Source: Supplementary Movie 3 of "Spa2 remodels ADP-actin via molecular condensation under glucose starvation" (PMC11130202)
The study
The authors remove glucose from living budding yeast, or block its use, and ask what happens to the actin cables and which proteins are involved. They compare wild-type cells with mutants.

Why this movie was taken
It compares actin cables in three strains during glucose starvation. Abp140-3×GFP (shown in grey) marks actin cables. Three panels, left to right, are labelled Abp140-3GFP (no mutation named, taken as wild type), hxk2Δ and cbp2Δ. The supplementary list for this movie instead names wild type, spa2Δ and cbp2Δ spa2Δ, so the genotypes of the middle and right panels are unsure. HXK2 encodes a glucose kinase; cbp2Δ is a respiration mutant; SPA2 encodes a polarisome scaffold protein. The imaging method is spinning-disc confocal. Six frames; the printed clock runs from 00:00 to 05:00 (5 min of starvation), about 1 min apart if evenly spaced. Scale bar 2 µm.

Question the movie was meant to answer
Do the Abp140-marked actin cables change during the first 5 min of glucose starvation, and does any change differ between the three strains?

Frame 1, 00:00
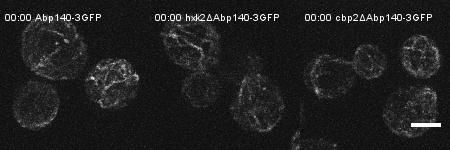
Budding yeast build actin cables as tracks along which myosin V carries vesicles and organelles toward the bud. In growing cells, formins at the bud tip (Bni1, held there by the polarisome scaffold Spa2) and at the bud neck (Bnr1) assemble the filaments. Tropomyosin stabilises them, and bundlers such as Abp140, the 3×GFP marker here, join them. Cables are known to turn over within about a minute, and recharging actin monomers needs ATP, so a sudden loss of glucose tests whether they can keep being rebuilt, be remodelled or be frozen in place. Losing Hxk2 would alter glucose phosphorylation, losing Cbp2 would remove respiration as a backup ATP source, and losing Spa2 would weaken formin anchoring; which of these applies to the second and third strains is unsure.

At the start, all three strains have cables or mesh. The large cell in the presumed wild type carries a few thin cables and bright spots, its neighbour has a dense mesh, and the third cell shows little beyond diffuse and cortical signal. In the strain labelled hxk2Δ, the upper cell holds a long cable leading toward its junction with a dimmer round partner, about 2.5 µm across and probably a large bud. The lower cell, with a much smaller dim bud, has short cables along its flank running toward that bud. Cells labelled cbp2Δ show mostly cortical strands. Cells of one strain already differ greatly, so each is best compared with itself over time.

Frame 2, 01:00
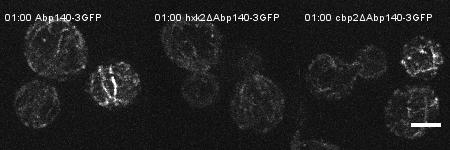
In the first minute, cables in the presumed wild type are remodelled rather than frozen. The densely meshed cell now carries two thick, nearly parallel cables, much brighter than its earlier strands, and the large cell has lost its old cable and spots and shows a differently placed curved one. Abp140 concentrated along fewer tracks suggests that filaments have been bundled together, or that new cables were assembled while ATP remained; one interval cannot separate these, and a shift in focus or cell rotation could contribute.

The strain labelled hxk2Δ goes the other way: the long cable toward the probable bud is gone and only faint strands and dots remain, as if disassembly outpaced rebuilding, though bleaching or defocus could also dim it. Cells labelled cbp2Δ diverge, one gaining bright clumps and short thick strands, another straight cables, while the pair beside them stays dim. With so few cells, a strain difference is only a hint.

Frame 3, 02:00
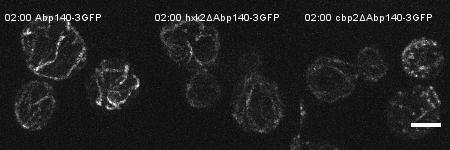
Cables are still being rebuilt or rearranged two minutes into starvation, so actin has neither frozen nor collapsed. In the presumed wild type, the large cell's faint curved cable gives way to a long, brighter, sharply bent one, and a second track lines its cortex. Its meshed neighbour loses both of the bright cables it had built and now carries dimmer curved, looping ones, so gathering Abp140 into a heavy bundle has not by itself made that bundle last. The third cell gains a short cable. Longer tracks in several cells fit continued formin assembly, bundling of existing filaments, or both; cell rotation or focus could add to the change.

Both hxk2Δ-labelled cells show strands again. The upper one has a short cable near its junction with its round partner and strands curving around dark, rounded areas, probably vacuoles. The lower one, with the small dim bud, regains a cable along the flank where it had one at the start. My suggestion that disassembly outpaced rebuilding therefore looks weak. Cells labelled cbp2Δ remain mixed: the formerly clumped cell now holds mostly cortical dots, perhaps actin patches or cable fragments, its lower neighbour trades its straight cables for an oblique one, and one cell of the dim pair gains thin curved strands.

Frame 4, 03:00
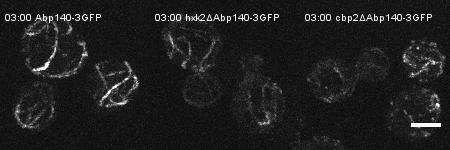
Cables in the presumed wild type are becoming fewer and more heavily labelled while some positions persist. In the large cell, a smooth arc replaces the bent cable but still meets the cortex at nearly the same place, where Abp140 is now most concentrated, and the cortical track beside it remains. The arc carries roughly a third more Abp140 per unit length along its middle than the bent cable did, while diffuse signal in the cell falls, so marker is moving onto cables. Its neighbour's loops partly give way to a thick diagonal cable, with one loop left beside it. This favours existing filaments merging into bundles, perhaps with slower disassembly as ATP falls, although new formin assembly at that cortical site could also thicken the base. The third cell joins in more modestly, with a brighter cortical arc and short parallel strands inside.

The upper hxk2Δ-labelled cell now has several long strands, among the brightest in this strain, some reaching the junction with its partner. The lower cell's flank cable fades, and a curved strand with a bright clump appears toward the end away from its small bud. Among cells labelled cbp2Δ, the dotted one regains short, thick strands, its lower neighbour trades its oblique cable for cortical clumps and a short strand, and the dim pair loses most of its strands. Bundling into long, thick cables looks strongest in the presumed wild type, but focus and cell-to-cell variation limit that comparison.

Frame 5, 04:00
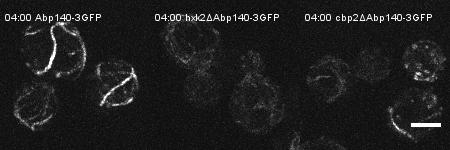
Cables in the presumed wild type are now beginning to persist. The neighbour keeps its diagonal cable between nearly the same cortical ends, with about the same amount of Abp140 as a minute ago, and a short cortical cable below it also stays while other strands fade. The large cell keeps its cortical track. Its arc becomes a long S-shaped cable ending near the former bright base, with Abp140 now spread more evenly and nearly doubled per unit length along its middle. That favours filaments consolidating along the whole bundle over local thickening at its base. Survival beyond the usual turnover of about a minute suggests slower disassembly, probably as ATP falls. The third cell has also gathered its cortical signal into a bright, V-shaped bundle, so all three wild-type cells now show some bundling.

The hxk2Δ-labelled cells lose most of their clear strands: the upper one keeps faint strands along its cortex and the lower one a short fragment and dots. Bleaching alone fits poorly, since wild-type cables stay bright, but a focus shift is likely to contribute, because the lower cell dims while its small bud brightens. Cells labelled cbp2Δ still rearrange: one swaps strands for clumps at one end, its lower neighbour gains a long cortical cable opposite its fading clumps, and one of the dim pair gains a short, thin cable.

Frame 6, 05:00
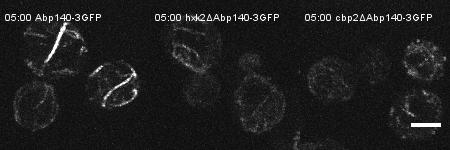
Actin in the presumed wild type now holds its strongest bundles, but not in every cell. In the large cell, the S-shaped cable gives way to a straight, thicker, brighter rod that keeps its upper end, while its lower end stops about 0.8 µm short of its former position. Tighter crosslinking would stiffen a bundle and straighten it, though tension, release of one end or a shift in focus could contribute. The cortical track I called persistent now breaks into pieces, so stabilisation is selective: its filaments may have joined the rod or disassembled. The neighbour's diagonal cable survives another minute almost unchanged, bending slightly, which supports slowed turnover without further thickening. The third cell loses its V-shaped bundle and keeps only faint strands, so its bundling was brief.

The upper hxk2Δ-labelled cell regains thin strands, including a loop probably around a vacuole, and the lower one shows a faint long strand, so cables were not permanently lost. Cells labelled cbp2Δ lose their longer cables, leaving dots and short strands, and the dim pair fades further. Neither mutant shows comparable thick, lasting bundles, suggesting weaker consolidation, but few cells, focus and uncertain genotypes prevent assigning a cause.

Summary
Yeast actin cables are normally short-lived tracks, assembled by formins and bundled by proteins such as Abp140, that carry cargo toward the bud. At 00:00 all three strains have thin cables or mesh. During starvation, all three presumed wild-type cells gather actin into bundles, two of them strongly. The meshed cell builds two bright cables by 01:00, loses them by 02:00, then keeps one diagonal cable from 03:00 to 05:00. The large cell goes from a thick arc (03:00) to an S-shaped cable (04:00) and a straight rod (05:00), with about three times as much Abp140 per unit length as at 02:00, while diffuse signal falls. The third cell makes a weaker bundle at 03:00 to 04:00 and loses it by 05:00. Bundling with slowed turnover fits best, though continued formin assembly may contribute.

The hxk2Δ-labelled cells repeatedly lose and regain thin strands. Cells labelled cbp2Δ switch between clumps, dots and short-lived cables.

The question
Yes for change; partly for strain. In the presumed wild type, cables become fewer, heavier and, in two cells, longer-lived. The cable pattern of the meshed cell is almost wholly replaced each minute at first (correlation 0.15) but largely kept from 03:00 (0.70 to 0.75). The large cell follows less fully, and no mutant cell shows such a rise.

The panel labels are doubtful. In the paper's 30-min movie, cells labelled cbp2Δ build thick cables by 02:30 that later last many minutes, unlike the third panel here. The Spa2-GFP movie carries these same Abp140 strain labels, so labels were probably reused. The supplementary list (spa2Δ, cbp2Δ spa2Δ) therefore fits better, implying that lasting bundles need Spa2. This is an inference: cells are few, focus varies, and there is no fed control. Minute-long intervals cannot separate bundling from new assembly.

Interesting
1. Bundling and stabilisation look separable: the meshed cell's brightest cables (01:00) vanish within a minute, yet a later, less bright one lasts. Falling ATP may slow disassembly only after 2 to 3 min. Moderately sure of the order, though rotation could hide a cable; an ATP sensor with rapid z-stacks would test it.

2. Spa2 is a candidate bundler. In companion movies Spa2-GFP lies along Abp140 cables by 01:20 of glucose starvation, and Spa2(1-535) cells form lasting bundles while Spa2(281-535) and Spa2(1-281) cells do not. Spa2 is not imaged here, so its role is a guess for this movie; sequencing the strains and restoring Spa2 would test it.

3. The large cell's cable straightens as it thickens, from 04:00 to 05:00. Dense crosslinking may stiffen it, or myosin may pull it taut. The shape change is clear, the cause uncertain; laser cutting, and removing Abp140 or fimbrin (Sac6) while marking actin another way, would help.

4. Dots appear in the cbp2Δ-labelled panel from 01:00. In respiration-deficient rho0 yeast, glucose depletion quickly gives Abp140 foci partly overlapping actin patches (PMC5349148), so these may be the same. Low confidence; co-imaging Abp1 would tell.

